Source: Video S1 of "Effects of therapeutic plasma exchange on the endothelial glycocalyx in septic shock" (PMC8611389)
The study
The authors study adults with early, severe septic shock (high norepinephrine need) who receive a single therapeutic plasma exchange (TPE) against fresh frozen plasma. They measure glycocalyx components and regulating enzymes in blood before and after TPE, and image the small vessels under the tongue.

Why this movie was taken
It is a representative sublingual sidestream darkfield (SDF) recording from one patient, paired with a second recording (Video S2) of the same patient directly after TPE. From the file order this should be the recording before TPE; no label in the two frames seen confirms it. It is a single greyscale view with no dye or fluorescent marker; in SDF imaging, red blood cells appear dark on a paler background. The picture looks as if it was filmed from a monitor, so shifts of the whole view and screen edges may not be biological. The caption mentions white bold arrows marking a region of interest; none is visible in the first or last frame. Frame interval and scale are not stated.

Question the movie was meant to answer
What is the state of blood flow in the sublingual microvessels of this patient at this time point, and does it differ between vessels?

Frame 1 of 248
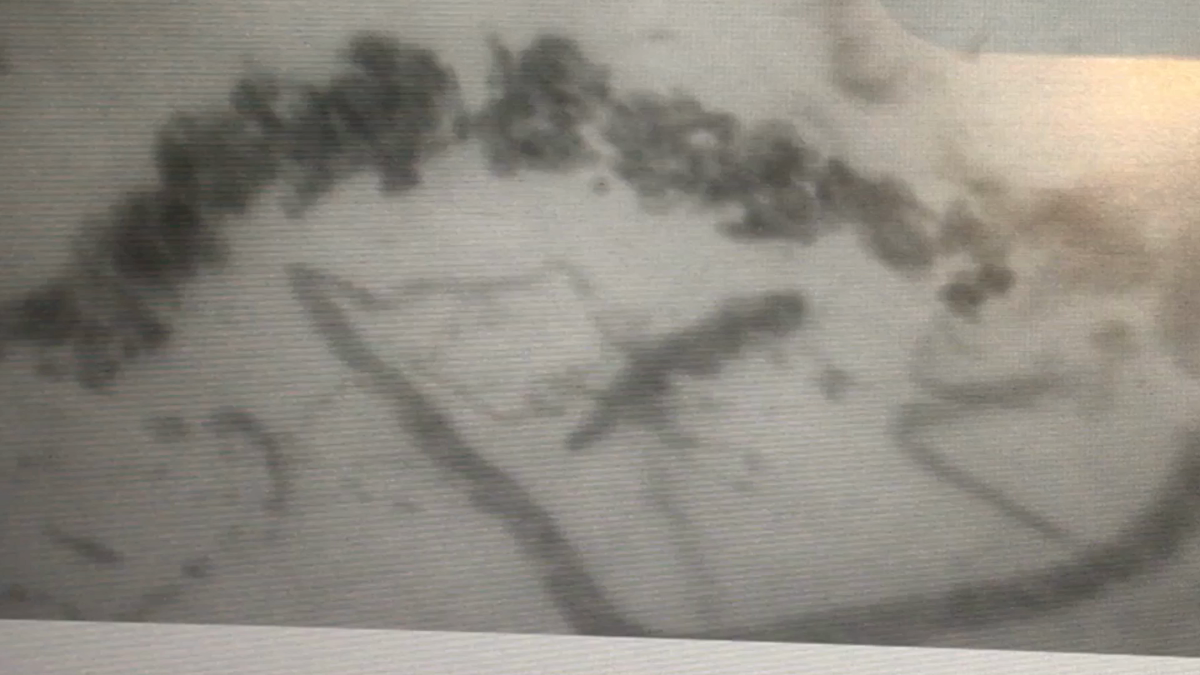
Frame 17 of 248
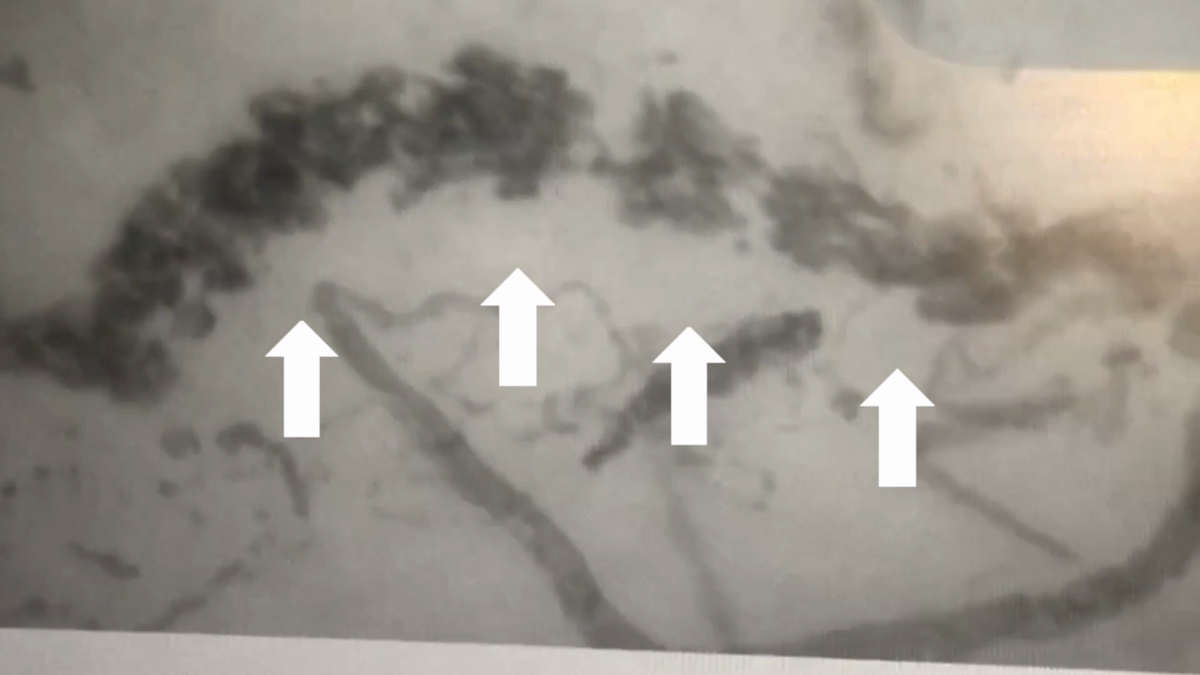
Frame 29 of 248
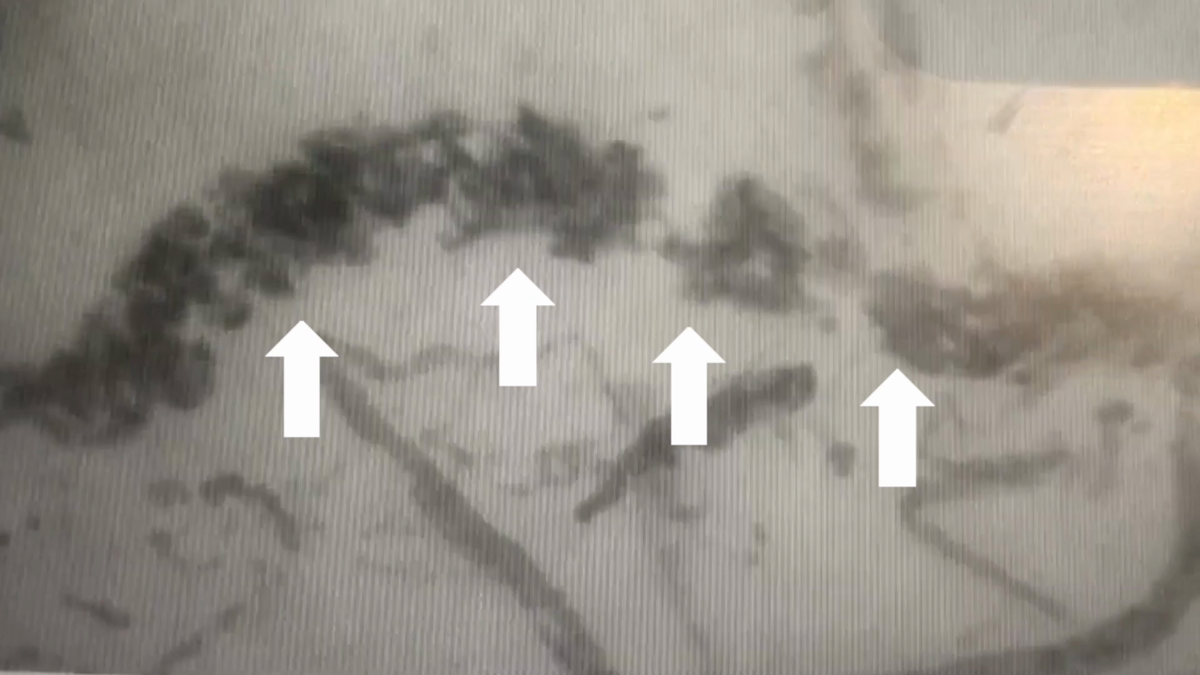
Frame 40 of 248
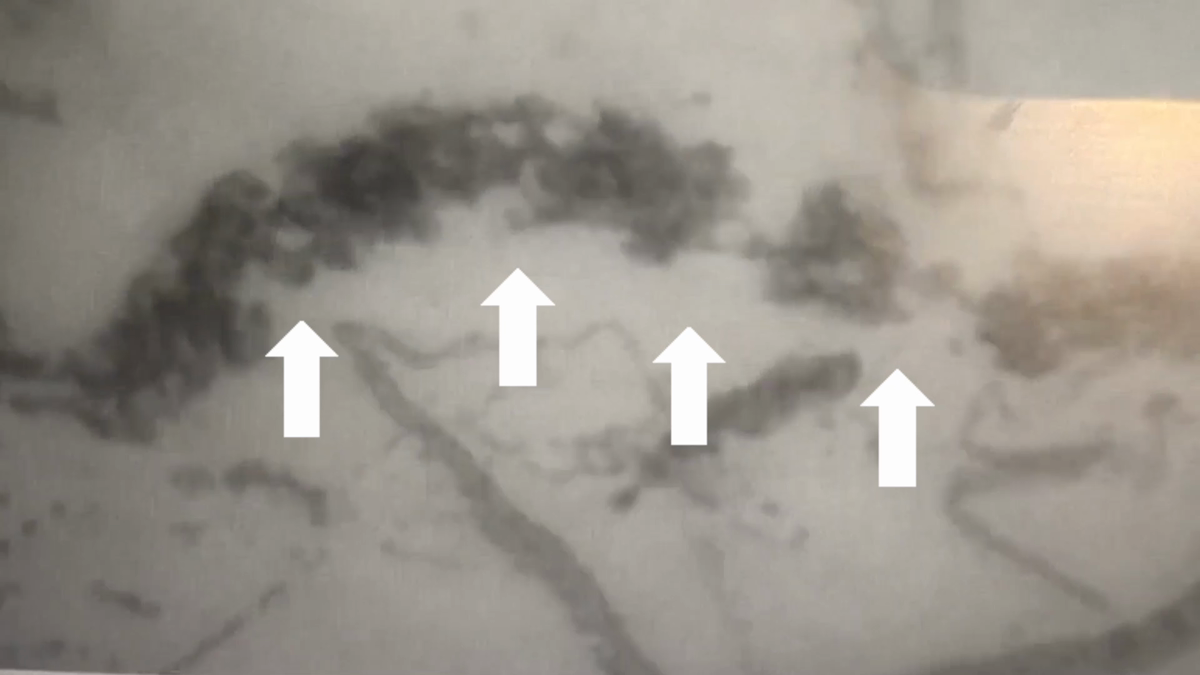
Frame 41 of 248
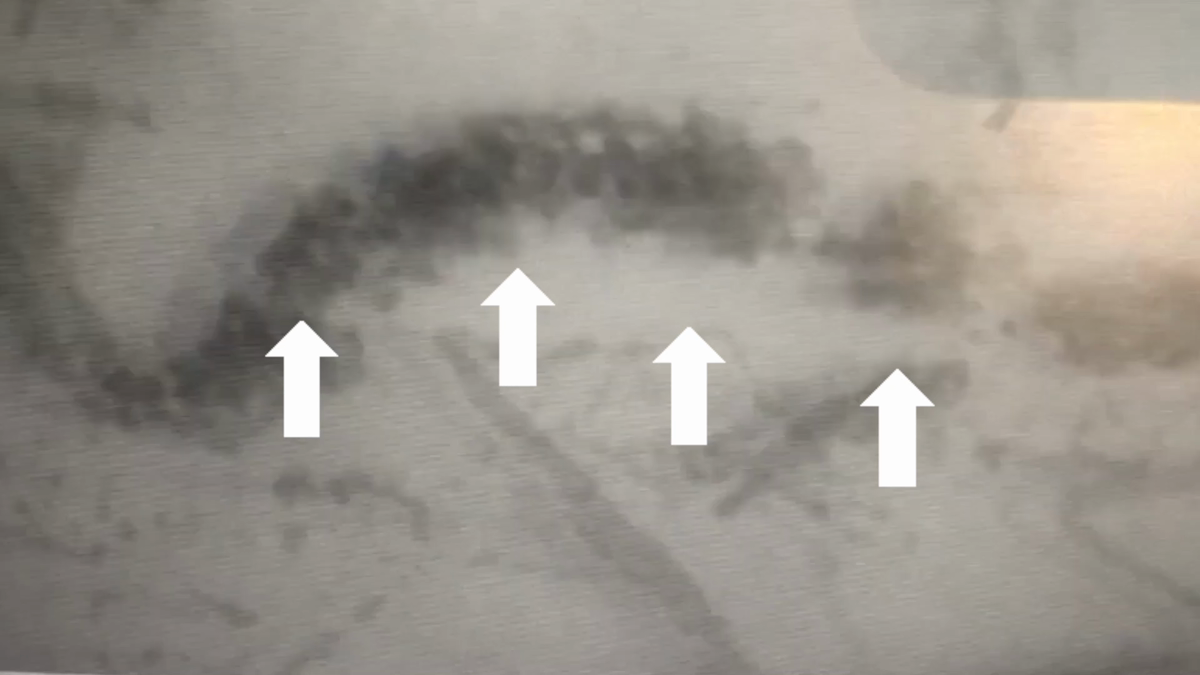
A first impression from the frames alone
The faster vessel is the clumped one, while slower neighbours keep smooth columns. In the frames, the arch carries ragged clumps throughout, while the straight and curved vessels hold smooth columns that usually creep at only a quarter to two-thirds of the arch's pace. Low shear is known to promote red-cell aggregation, and neighbouring vessels share much the same plasma. Neither slow flow nor raised fibrinogen alone therefore explains the contrast. I infer that local haematocrit, shear rate scaled to vessel width, residence time upstream, or the arch's feeding territory matters. An optical alternative is that aggregates in narrow vessels span the lumen as stacked cells and so look smooth.

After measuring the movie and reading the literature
Clumped wide vessel moves as a low-shear plug
In one field from one septic-shock patient, blood in a wide vessel under the tongue moves about twice as fast as in two narrow neighbours yet is more clumped, but once width is allowed for, its shear is equal or lower and it slides as one plug, so the contrast does not contradict clumping at low shear.

What speaks against the finding comes first. The clumped arch is faster than its smooth neighbours, but the rule covers only 2 of 4 other vessels: a beaded vessel is slowest and most broken, and a stub is stalled and scalloped. The two smooth vessels appear to meet at the screen edge and may be one stream. The straight vessel's pace also wanders, nearing the arch's in the last third of the best window, where its signal is weak.

Within those limits the contrast is real. After registration to the tissue, the arch moves at 3.0 px/frame, the straight vessel at 1.5 (95% interval 1.0-2.7) and the curved one at 1.7 (1.2-2.2), all above a shuffled null. Texture that travels with the blood is 0.105-0.172 of optical density in the arch and 0.03-0.06 in the neighbours. Focus is not the reason: the smooth vessels have sharper edges, and the arch needs blur of about 8 px to match the curved one.

The reader took this as a problem for low shear. The test the reader asked for, pace divided by width, removes most of it. Relative to the arch, pseudo-shear is 1.57 (0.98-2.70) in the straight vessel, 1.55 (1.01-1.90) in the curved and 0.72 (0.53-1.03) in the beaded one. Median values thus place broken columns below smooth ones in 4 of 4 moving vessels, with the stalled stub agreeing. This ordering is post hoc, its intervals nearly touch or overlap, and one early window gives 0.94 for the straight vessel. Corrected for curvature, the arch also has nearly the same pace across its measured width: it slides as a plug, with little shear inside.

Cause is untested. Plug motion could follow from clumping. Shear differs about 1.5-fold but texture 2-5-fold, so local cell supply may add; the arch's higher optical density is no proof, since it is also deeper. Cells are not resolved, so stacked cells in the smooth columns remain possible.

The paper calls the arrowed region near-stasis and plots only glycocalyx measures from this imaging; Figs 1 and 5 do not bear on it. S2 cannot test the relation. The nearest opened work, PMC4065105, already ties aggregation and blunted flow to velocity over width; PMC5355999 shows smaller aggregates in low-flow branches. What remains is one example from one field of one patient.

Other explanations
1. Upstream history or unequal feeding (local cells, aggregates or residence time), the reader's inference: about 22% as main cause. For: small, uncertain shear difference. Against: not needed to sort the vessels seen. Untested: no upstream view; OD per px of width (arch 0.0049, straight 0.0068, curved 0.0045) does not show higher haematocrit in the arch.

2. Narrow-lumen optics (aggregates span the lumen and look smooth): about 14%. For: clump grain about 8-10 px full width (half-correlation length 4-5 px) against an 18-22 px lumen; no cell is resolved. Against: 2 of 2 other vessels of like width, beaded and stub, do show structure. This cannot be closed without higher magnification.

3. Defocus or screen noise: about 3%. Against: sharper edges in the smooth vessels and the blur control. Remaining doubt: low OD hides faint texture.

4. Clumping despite higher shear in the arch (the implied paradox): about 1%. Against: pseudo-shear and plug motion; no estimate puts arch pseudo-shear clearly above the neighbours (highest: distal straight at 0.94 of arch in frames 1-34).

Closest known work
Nearest, opened in part: PMC4065105, in vitro. Aggregation alters haematocrit and velocity profiles and increases bluntness, as a function of velocity/width, identified there with the pseudo-shear rate. Same: the variable and the plug-like flow. Differs: microchannels, no patient.

PMC5355999, opened in part: aggregates were unexpectedly smaller in lower-flow branches, with lower haematocrit there. Same: slower branch, finer texture. Differs: diverging T-channel, while here vessels join.

PMC9967909, opened in part: human sublingual vessels; shear rate falls as diameter rises. Differs: sickle cell study, no clump texture.

Abstracts only: PMC6082273, PMC6053157. Bishop et al. 2001 is cited inside PMC4065105; not opened.

Left as new: only a side-by-side example in one septic-shock field.

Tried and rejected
Total texture: does not separate vessels, screen noise dominates pale ones. Speeds under arrows or at the screen edge: spurious, up to 9 px/frame. In a check the straight vessel's second half read 2.7-3.0 with weak correlation; re-tested in a check, the distal part gives 1.9 and the whole vessel 2.1-2.8. My earlier statement that pace and pseudo-shear both fail to order the vessels is withdrawn: pace fails, median pseudo-shear does not. Backward jumps of the arch around frames 40-50, 98-108, 155-165 and 218-228 coincide with whole-field excursions; not used. S2 narrow vessels: no usable track. Searches for sublingual or conjunctival sludging in sepsis gave no closer match.

